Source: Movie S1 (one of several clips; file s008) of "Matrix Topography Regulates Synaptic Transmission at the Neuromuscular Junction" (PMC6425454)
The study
The authors grow mouse myotubes, from primary myoblasts or the C2C12 line, on Matrigel-coated poly(urethane acrylate) substrates that are flat or have grooves 200 or 1600 nm wide. Mouse cortical neural stem cells, grown as neurospheres, are plated on top and co-cultured for about 7 days; controls have no neural stem cells.

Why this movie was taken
It belongs to the functional tests, in which cultures are filmed around addition of glutamate (excitatory neurotransmitter) or curare (acetylcholine receptor blocker). Single panel, transmitted light on an inverted microscope, no fluorescent marker. The methods give recording at 30 frames per second; many frames in the file are repeats. No clock, scale bar or label is visible in the first and last frames. Unsure: which myoblast source, substrate and drug this clip shows, whether neural cells are present, and when the drug is added, if within the clip.

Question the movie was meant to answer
Do the myotubes move, where and how often, and does the movement change during the recording?

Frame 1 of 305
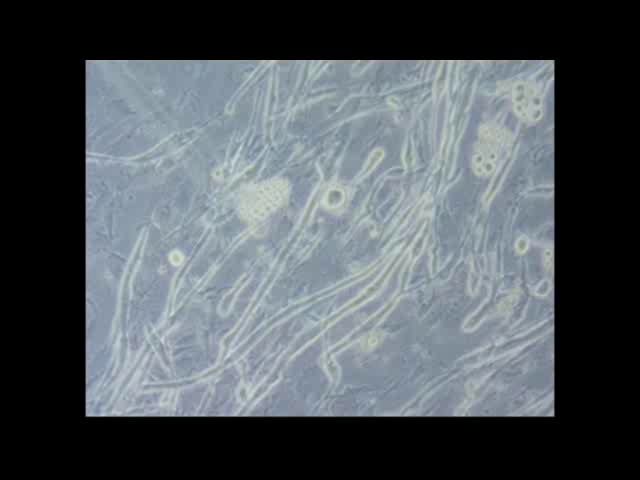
Mouse myoblasts have left the cell cycle and fused here into myotubes, long multinucleate muscle cells that phase halos outline as parallel-sided tubes. Many lie side by side in bundles, and one bundle fans out from a narrow convergence point, so a pull by one tube could be passed to its neighbours. Most share a rough oblique axis, but some bend, cross or end in blunt, club-like tips; this alone cannot tell a grooved substrate from a flat one.

In muscle generally, acetylcholine released by a motor axon opens receptors on the myotube, depolarisation releases calcium from the sarcoplasmic reticulum, and myosin pulls on actin. Glutamate should act mainly by exciting neurons upstream, whereas curare blocks the acetylcholine receptors. Cultured myotubes can also twitch without nerve, so movement by itself would not prove innervation.

The round, bright cells are weakly attached, perhaps unfused or dying. The clusters filled with round, refractile compartments could be cell aggregates or vacuolated, lipid-laden cells; they do not look clearly like neurospheres, and I cannot identify neurites among the thin processes.

The myotubes look intact and mostly extended, with no obvious mass detachment. Whether any is contracting cannot be judged from one frame; the blunt tips and the fan's convergence point are good places to watch for shortening.

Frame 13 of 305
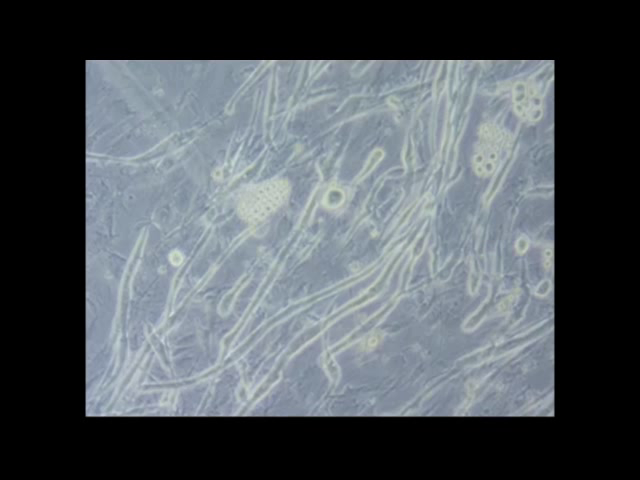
The myotubes of the fan relax at the end of this interval, so at least one was probably already contracted when the clip began. The tubes and the dark inclusion just below the convergence point slide up along the bundle, while the lower part of the fan slides the opposite way, so the two halves move apart as a shortened tube lengthens. Each half moves only about a tenth of a tube's width, and the clusters and distant tubes stay where they are. The change is too local and too opposed in direction for a dish movement, although the crisper outlines after the first frames come from compression.

The picture is held unchanged from frame 2 to frame 12 and renewed at 13, so the speed of relaxation cannot be read. If playback matches the recording rate, it took 0.4 s or less, fast enough for calcium being pumped back into the sarcoplasmic reticulum. The trigger is unknown: mouse primary myotubes can contract without any nerve (PMC6190753).

The clusters look more like lipid-laden or vacuolated cells, because round refractile compartments of graded size sit packed within smooth outlines. That identity remains a guess.

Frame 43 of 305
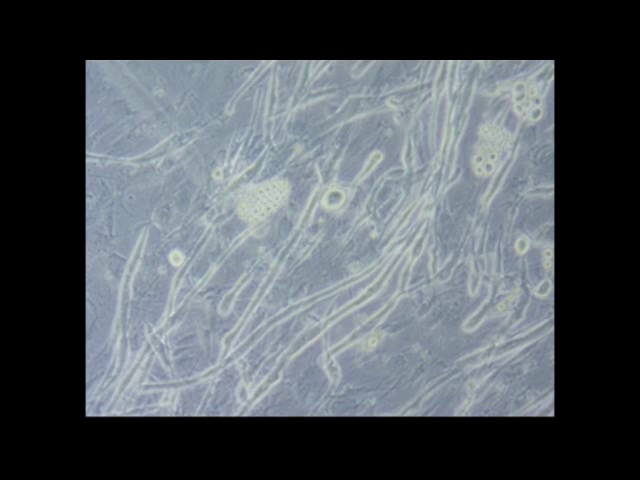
At least four muscle units are now active, each on its own schedule. The fan stays nearly relaxed for most of the interval and then contracts at frame 43: its upper tubes, with the dark inclusion, slide down along the bundle while the lower ends slide up toward them. Both ends approaching a middle region is what a shortening, anchored tube should do.

The long tube running past the large round cell had already contracted about 0.6 s earlier, relaxed, and contracts again at frame 43, drawing its branched upper end toward the round cell. The club-like tip pulls back along its own axis at frame 43, by about a fifth of a tube's width. On the other side of the fan, a blunt-ended tube draws its tip in at frame 37 and has returned by 43.

These displacements are small, and clusters and most other tubes do not follow, so dish movement cannot explain them. The blunt-ended tube pulls while the fan is relaxed, so the units are not all obeying one signal. Spontaneous firing or separate nerve inputs would both fit.

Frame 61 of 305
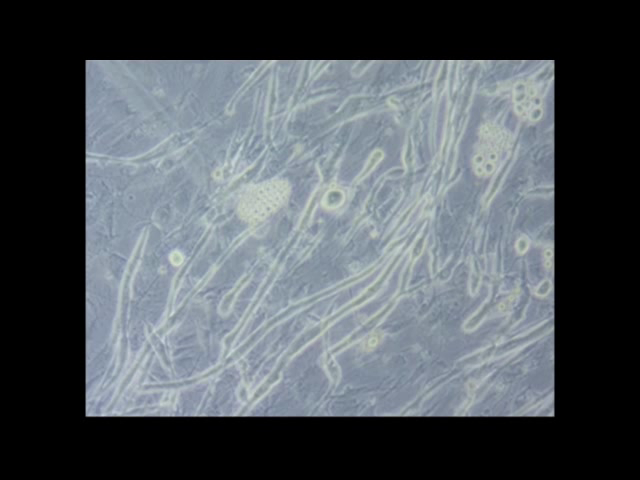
The fan completes a full cycle here: it relaxes over the two pictures after frame 43 and contracts again at frame 61, about 0.6 s later if playback matches the recording rate. Each time the upper tubes and lower ends move toward each other and then apart, so this is active shortening followed by relaxation rather than drift.

The tube beside the large round cell keeps different time, lengthening at frame 49 and shortening again at 55 while the fan is relaxed. It tugs the round cell back and forth slightly, so that cell is attached firmly enough to the tube to be carried. The club-like tip springs back out at frame 49 and stays extended, which makes its earlier retraction a brief twitch.

The camera picture is renewed only about five times a second, each copy being held for roughly six frames. A twitch of 0.1 to 0.2 s could therefore fall between pictures, and the force of any one beat may be underestimated.

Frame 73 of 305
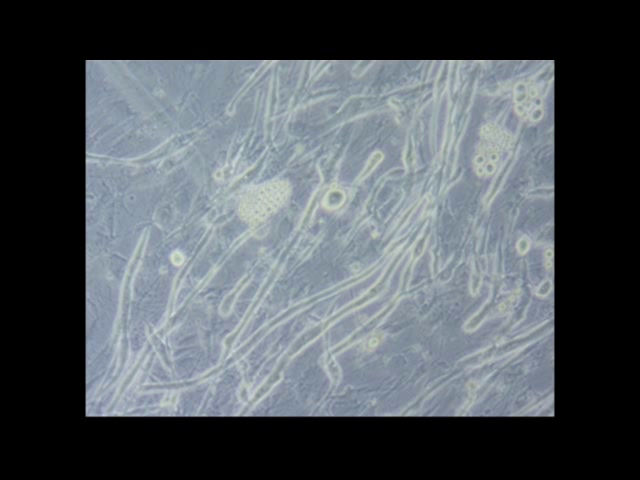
The fan relaxes from its frame 61 contraction by frame 67 and stays relaxed at 73. Meanwhile the blunt-ended tube on the other side of the fan draws its tip in at frame 67 and releases it, and the club-like tip pulls back along its axis at 73. The beats of these tubes do not coincide, so each is probably excited separately.

At frame 73 the whole field also shifts slightly in one direction, clusters, round cells and distant tubes together. This is far more even than any muscle pull and best explained by the dish or stage. The retraction of the club-like tip stands out because it exceeds that shared shift and runs along the tube's own axis.

A shared movement like this is no evidence that a drug was added.

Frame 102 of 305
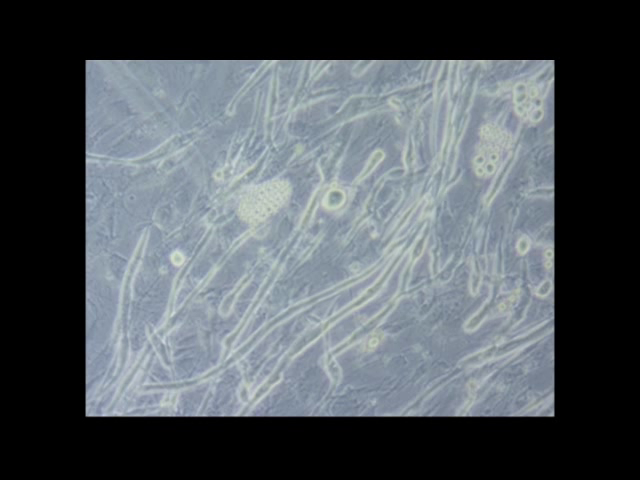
The fan goes from quiet to repeated beating. It stays nearly relaxed until frame 90, contracts strongly there, relaxes by 96 and contracts again at 102, a cycle of about 0.4 s if playback matches the recording rate. The upper tubes and the dark inclusion are pulled down the bundle while the lower ends are pulled up, by up to a fifth of a tube's width, so the pull I suspected below the convergence point is a real contraction.

The tube beside the large round cell also beats, shortening at frames 78 and 90 and lengthening between them. The club-like tip pulls in at 90, and the blunt-ended tube across the fan twitches at 78 and 96. At frame 90 three units coincide, but by 96 and 102 they have separated again.

The stronger, faster beats in the fan mean more calcium release per second there, or more tubes joining in. Nothing visible marks a drug addition.

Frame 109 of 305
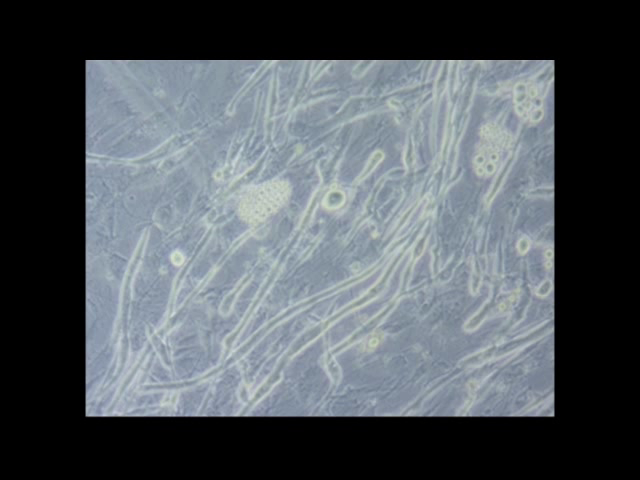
The fan relaxes between frames 102 and 109: the upper tubes and the dark inclusion slide back up the bundle and the lower ends slide back down, within one renewal of the picture, about 0.2 s or less if playback matches the recording rate. This return completes the second of two beats 0.4 s apart, and its speed fits a twitch ending as calcium is pumped back into the sarcoplasmic reticulum.

The tube beside the large round cell does the opposite, shortening at frame 108 just as the fan lengthens, and the round cell is drawn along slightly. Neighbouring muscle in the same dish therefore runs out of step, which argues against a single pulse of excitation, or a fluid disturbance, driving everything at once.

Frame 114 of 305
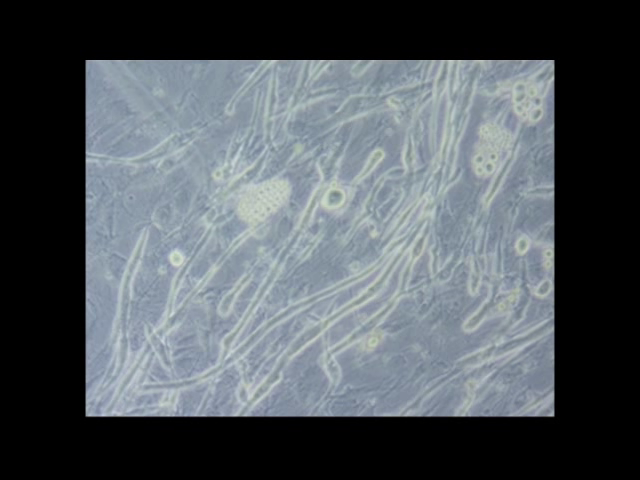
The fan starts another contraction at frame 114, moderate so far: its upper tubes and the dark inclusion are drawn down the bundle and the lower ends slightly up. The tube beside the large round cell lengthens at the same moment, so the two units remain out of step.

Both movements are superimposed on a shift of the whole field, clusters, round cells and distant tubes alike, which almost exactly undoes the shift seen at frame 73. A field that jumps, holds for about 1.4 s and jumps back is best explained by the dish or stage moving and returning. It could in principle be a large sheet of muscle pulling the preparation, but the displacement is nearly equal everywhere, which a local contraction would not give.

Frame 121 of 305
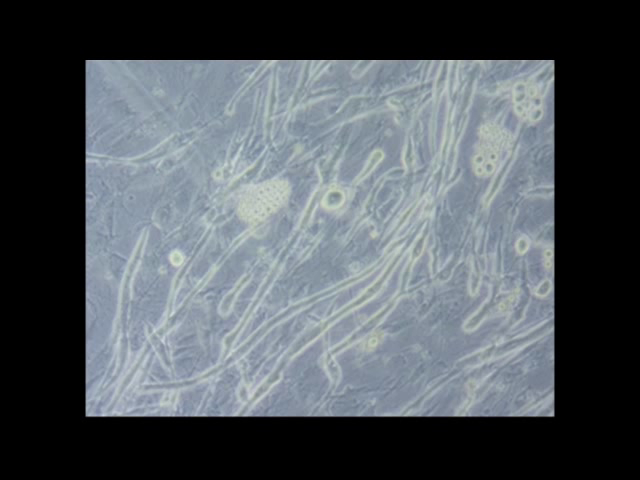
The fan's contraction deepens at frame 119 instead of relaxing. The upper tubes are drawn further down the bundle and the lower ends further up, so this beat spans two pictures, about 0.4 s if playback matches the recording rate. Either one tube took longer to reach its peak, or two beats came close enough together to add; with a picture only every 0.2 s these cannot be separated.

The tube beside the large round cell shortens in the same picture, pulling its branched upper end and the round cell toward its middle. The two units were opposed at frame 114, so their agreement here is probably chance timing of two different rhythms rather than shared drive. The blunt-ended tube across the fan and the distant clusters stay still.

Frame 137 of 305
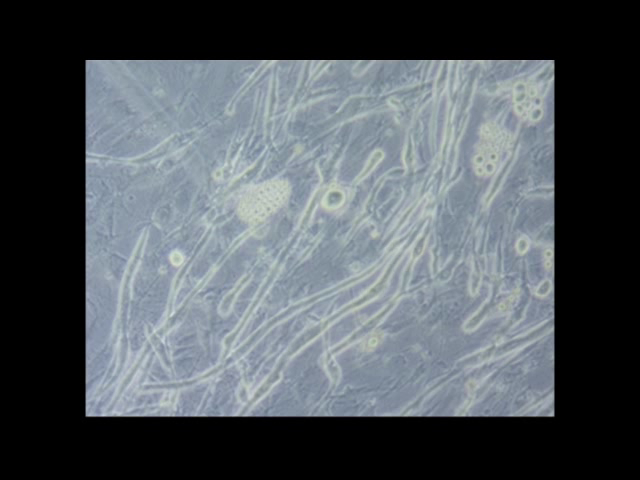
The fan beats once more, and the whole cycle can be followed: relaxed at frame 125, contracted at 131, relaxed again at 137. During the contraction the tubes and the dark inclusion below the convergence point move down the bundle while the lower ends move up, which is true shortening between two anchored ends. Adhesion probably carries passive neighbours, because the whole width of the bundle bends together.

The cycle takes about 0.4 s if playback matches the recording rate, with rise and fall each within one 0.2 s picture step. That is the pace of single twitches: a brief calcium release, then re-uptake. The tube beside the large round cell shortens only partly in this interval, so it does not copy the fan. The club-like tip, the blunt-ended tube across the fan and the clusters hold still.

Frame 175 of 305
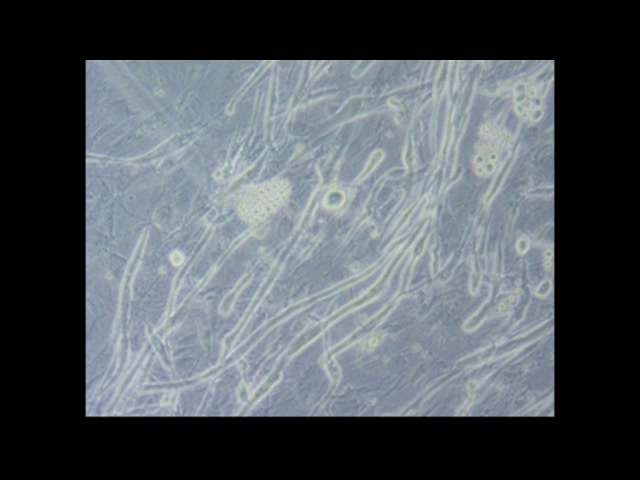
The fan now beats in a steady train: it contracts at frames 143, 155 and 167 and relaxes at 149, 161 and 173, one beat every 0.4 s or about 2.5 per second if playback matches the recording rate. Each beat draws the upper tubes and the dark inclusion down the bundle and the lower ends up, then lets both go. The picture is renewed only five times a second, so this is the fastest rhythm it can show and the true rate could be higher.

Other units keep their own time. The tube beside the large round cell shortens at 143, 155 and 173, and the blunt-ended tube across the fan twitches once, at 149, while the fan is relaxed.

Regular beating does not need a motor neuron: in aneural mouse myotubes, sodium, calcium and calcium-activated potassium currents produce electrical activity above 1 Hz (PMC6190753). Repetitive nerve firing could look the same, so the train alone does not show innervation.

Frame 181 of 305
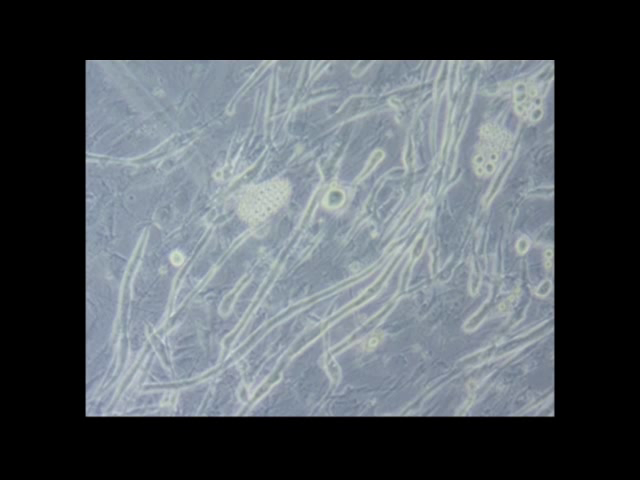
The fan contracts again at frame 179, in step with its 0.4 s rhythm. The tubes and the dark inclusion just below the convergence point are drawn down the bundle, and the lower ends are drawn up toward them, so the crowded borders bend and regroup. The full displacement is present in the first renewed picture, so the rise takes 0.2 s or less if playback matches the recording rate, which suits calcium-triggered myosin pulling.

The tube beside the large round cell lengthens in the same picture, returning its branched upper end and easing the round cell back. One unit shortening while another relaxes again points to separate excitation. The segment with the dark inclusion moves with the bundle; a lasting change of its width cannot be separated from that movement.

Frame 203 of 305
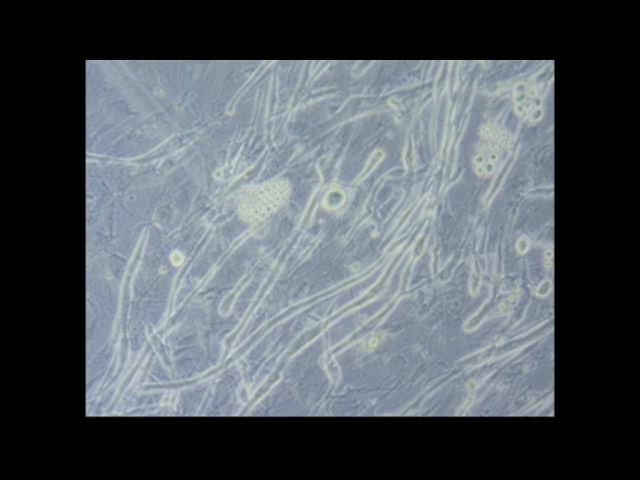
The fan relaxes cleanly at frame 185, contracts once more at 191, and relaxes again at 197, where it stays through 203. The contraction seen at 181 was therefore a discrete twitch: the upper tubes and dark inclusion slide back up the bundle and the lower ends back down within about 0.2 s, if playback matches the recording rate.

The train of beats 0.4 s apart then appears to break off after 191, with no new contraction in the last two pictures. Fewer calcium releases, a failed excitation or beats falling between pictures could each explain that, and nothing marks a drug addition.

The tube beside the large round cell lengthens at 185 and shortens at 191 together with the fan, then lengthens again. The blunt-ended tube across the fan and the clusters do not follow.

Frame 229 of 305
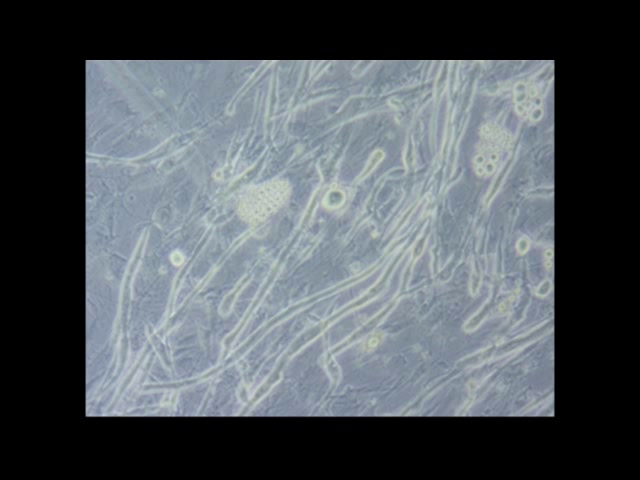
The fan pauses. After its last full beat at frame 191 it stays relaxed here, apart from one weak pull at 221 that moves the upper tubes and the dark inclusion less than half as far as before. The pull reverses by the next picture, so it was probably a small twitch, perhaps of only one of the tubes.

The pause belongs to the fan, not to the culture. The tube beside the large round cell shortens at frames 209 and 221 and relaxes between and after them, about 0.4 s apart if playback matches the recording rate. The blunt-ended tube across the fan draws in its tip once, at 209.

Because neighbours keep beating, a receptor blocker or a lack of calcium affecting the whole dish is an unlikely cause. Local fatigue, inactivated channels or a pause in one nerve input would fit better, but these are guesses.

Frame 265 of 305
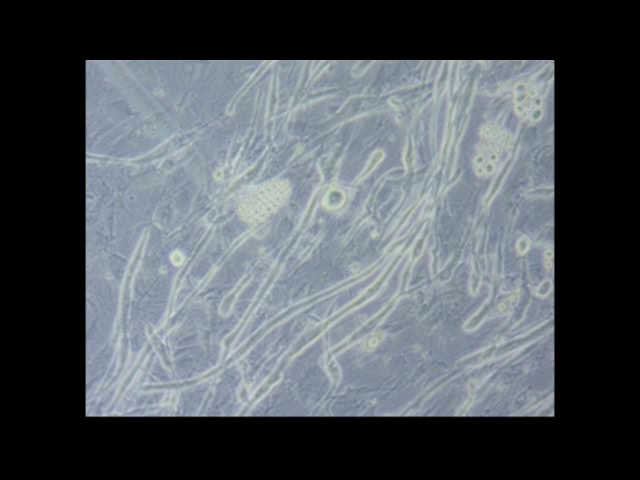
The fan resumes beating. It stays relaxed until frame 245, 1.6 s after its pause began if playback matches the recording rate, then contracts, releases only halfway at 251, relaxes at 257 and contracts strongly again at 263. The slow release at 251 suggests either a longer contraction or a second, weaker beat before calcium had been cleared. The upper tubes with the dark inclusion and the lower ends approach each other each time, as before.

The blunt-ended tube across the fan draws its tip in at 251 and holds it there through 257, about twice as long as its usual single-picture twitch, before releasing. The tube beside the large round cell goes on shortening at 239 and 257, keeping a rhythm of its own through the fan's pause and restart.

Because no other unit stops or starts with the fan, the restart looks local and gives no sign of a drug effect.

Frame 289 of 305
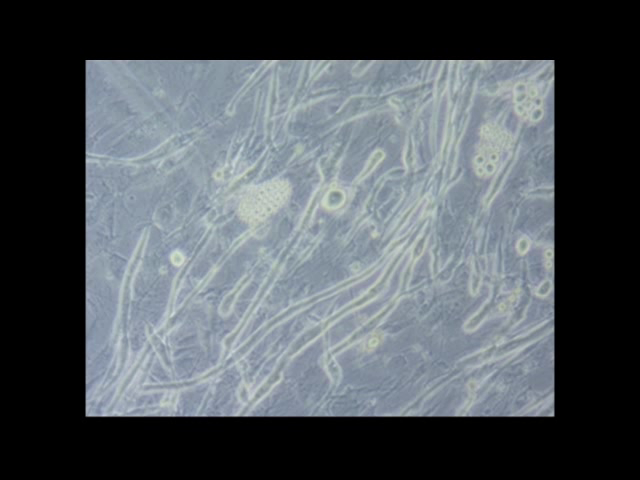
The fan relaxes at frame 269, contracts at 275 and relaxes again by 281, staying quiet to 289. The beat follows the one at 263 after 0.4 s if playback matches the recording rate, and again draws the upper tubes with the dark inclusion and the lower ends toward each other before releasing both.

At frame 275 the tube beside the large round cell and the blunt-ended tube across the fan pull in the same picture as the fan. This is one of few coincidences; with several units firing often, chance would produce some.

The club-like tip, quiet for several seconds apart from slight tugs as its neighbour beats, retracts along its own axis at 281 by roughly a quarter of a tube's width and springs back by 287. The other units are relaxed then, so this tube is firing by itself. Its blunt free end moves visibly because little holds it there.

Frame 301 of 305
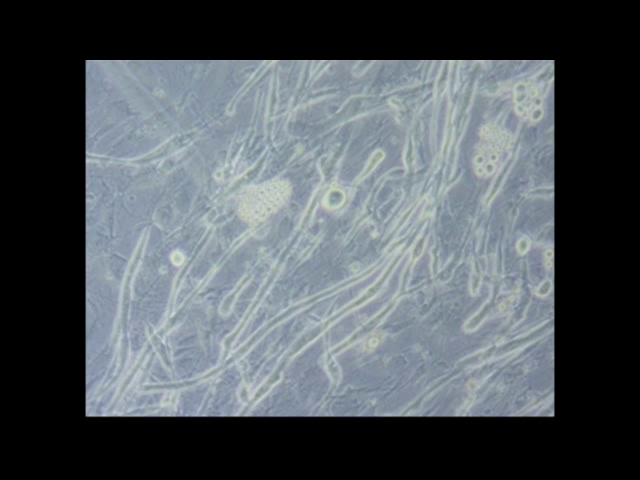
The club-like tip and then the fan contract. At frame 293 the tip retracts along its own axis by up to a third of a tube's width, its largest twitch so far, and is extended again at 299. It follows its frame 281 twitch by about 0.4 s if playback matches the recording rate. The tube beside the large round cell shortens at 293 as well, but that neighbour's other beats barely move the tip, so the tip's own tube is probably pulling.

The fan, relaxed through 293, contracts at 299: the upper tubes and the dark inclusion move down the bundle and the lower ends move up. The full movement is present in the first renewed picture, so the rise takes 0.2 s or less. It comes about 0.8 s after the fan's previous beat, slower than its earlier steady train, so the bundle is now firing irregularly. Nothing here identifies the trigger or shows a drug effect.

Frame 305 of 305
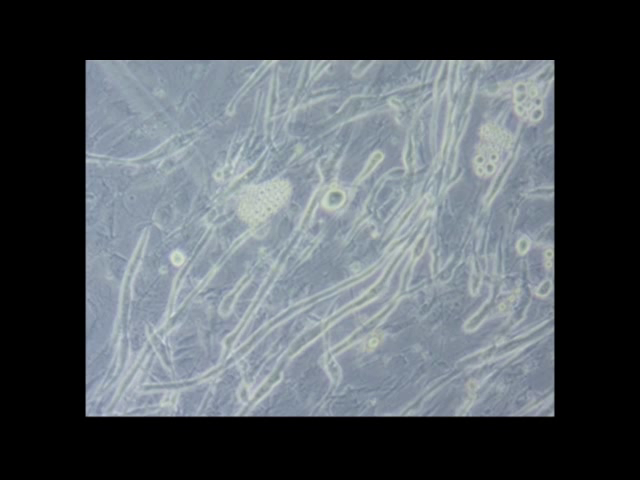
The fan relaxes in the last picture, its upper tubes and dark inclusion sliding back up the bundle and the lower ends back down, which completes the twitch that began at 299. In the same picture the club-like tip retracts along its axis again, about 0.4 s after its previous twitch if playback matches the recording rate. Its return is not recorded because the clip ends.

So the culture is still active at the end, with these two units out of step. The blunt-ended tube across the fan and the clusters stay still. Spontaneous excitation of single tubes or bundles explains such independent beating simply, but separate nerve inputs could do the same, and the clip alone shows neither innervation nor a response to glutamate or curare.

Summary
Myoblasts have fused into myotubes, and several contract throughout the clip by small amounts, up to about a third of a tube's width. In a beat of the fan, its upper tubes with the dark inclusion slide down the bundle while its lower ends slide up, then both return: anchored muscle shortening and relaxing. Clusters and distant tubes stay still. Calcium release and re-uptake would give this pace. Times assume playback at 30 frames per second; the picture is renewed only about five times a second.

The fan is already contracted when the clip opens, relaxes by frame 13, and beats at 43 and 61. From 90 to 196 it beats in a train, mostly every 0.4 s. It then pauses for about 1.6 s apart from one weak pull, and resumes irregularly at 245, 263, 275 and 299.

The long tube beside the large round cell beats on its own schedule and tugs that cell. The club-like tip retracts at 43, 73, 90, 281, 293 and 305, and a blunt-ended tube across the fan twitches about eight times. A shift of the whole field at 73, reversed at 114, is probably the dish or stage.

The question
Yes, the myotubes move. At least four units do: the fan, the tube beside the round cell, the club-like tip and the blunt-ended tube across the fan. Most of the field hardly moves. The fan gives about 15 beats in 10 s, near 2.5 per second in its train; the tube beside the round cell gives about 17, later mostly 0.6 s apart. These are minimum rates, because brief or faster beats could fall between pictures.

The movement changes, but locally: the fan speeds up, pauses and resumes while other units continue. No field-wide start or stop is seen, no addition of glutamate or curare is visible, and no neurites are identifiable. Mouse primary myotubes can contract without nerve (PMC6190753), so the clip cannot separate spontaneous from nerve-driven beating or show a drug effect.

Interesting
1. The units beat out of step: the fan and the tube beside the round cell show almost no correlation. Separate pacemaking in each tube, or separate nerve inputs, would explain this; one shared signal would not. Confidence is high for independence, low for its cause. Faster filming with calcium imaging, then curare and tetrodotoxin, would show whether receptors or action potentials are needed.

2. The fan's pause while its neighbours beat suggests a local cause, such as fatigue, channel inactivation or a silent nerve input. Confidence is moderate that it is local, low for mechanism. Recording membrane potential and calcium in one fan tube through a pause would show whether excitation or contraction fails.

3. The clusters contain packed, refractile compartments of graded size, suggesting lipid-laden, adipocyte-like cells. Human muscle progenitors can become fat cells with many droplets in culture (PMC4650547). Confidence is moderate for droplets, low for identity. Lipid dye and perilipin staining could distinguish them from vacuolated or aggregated cells.

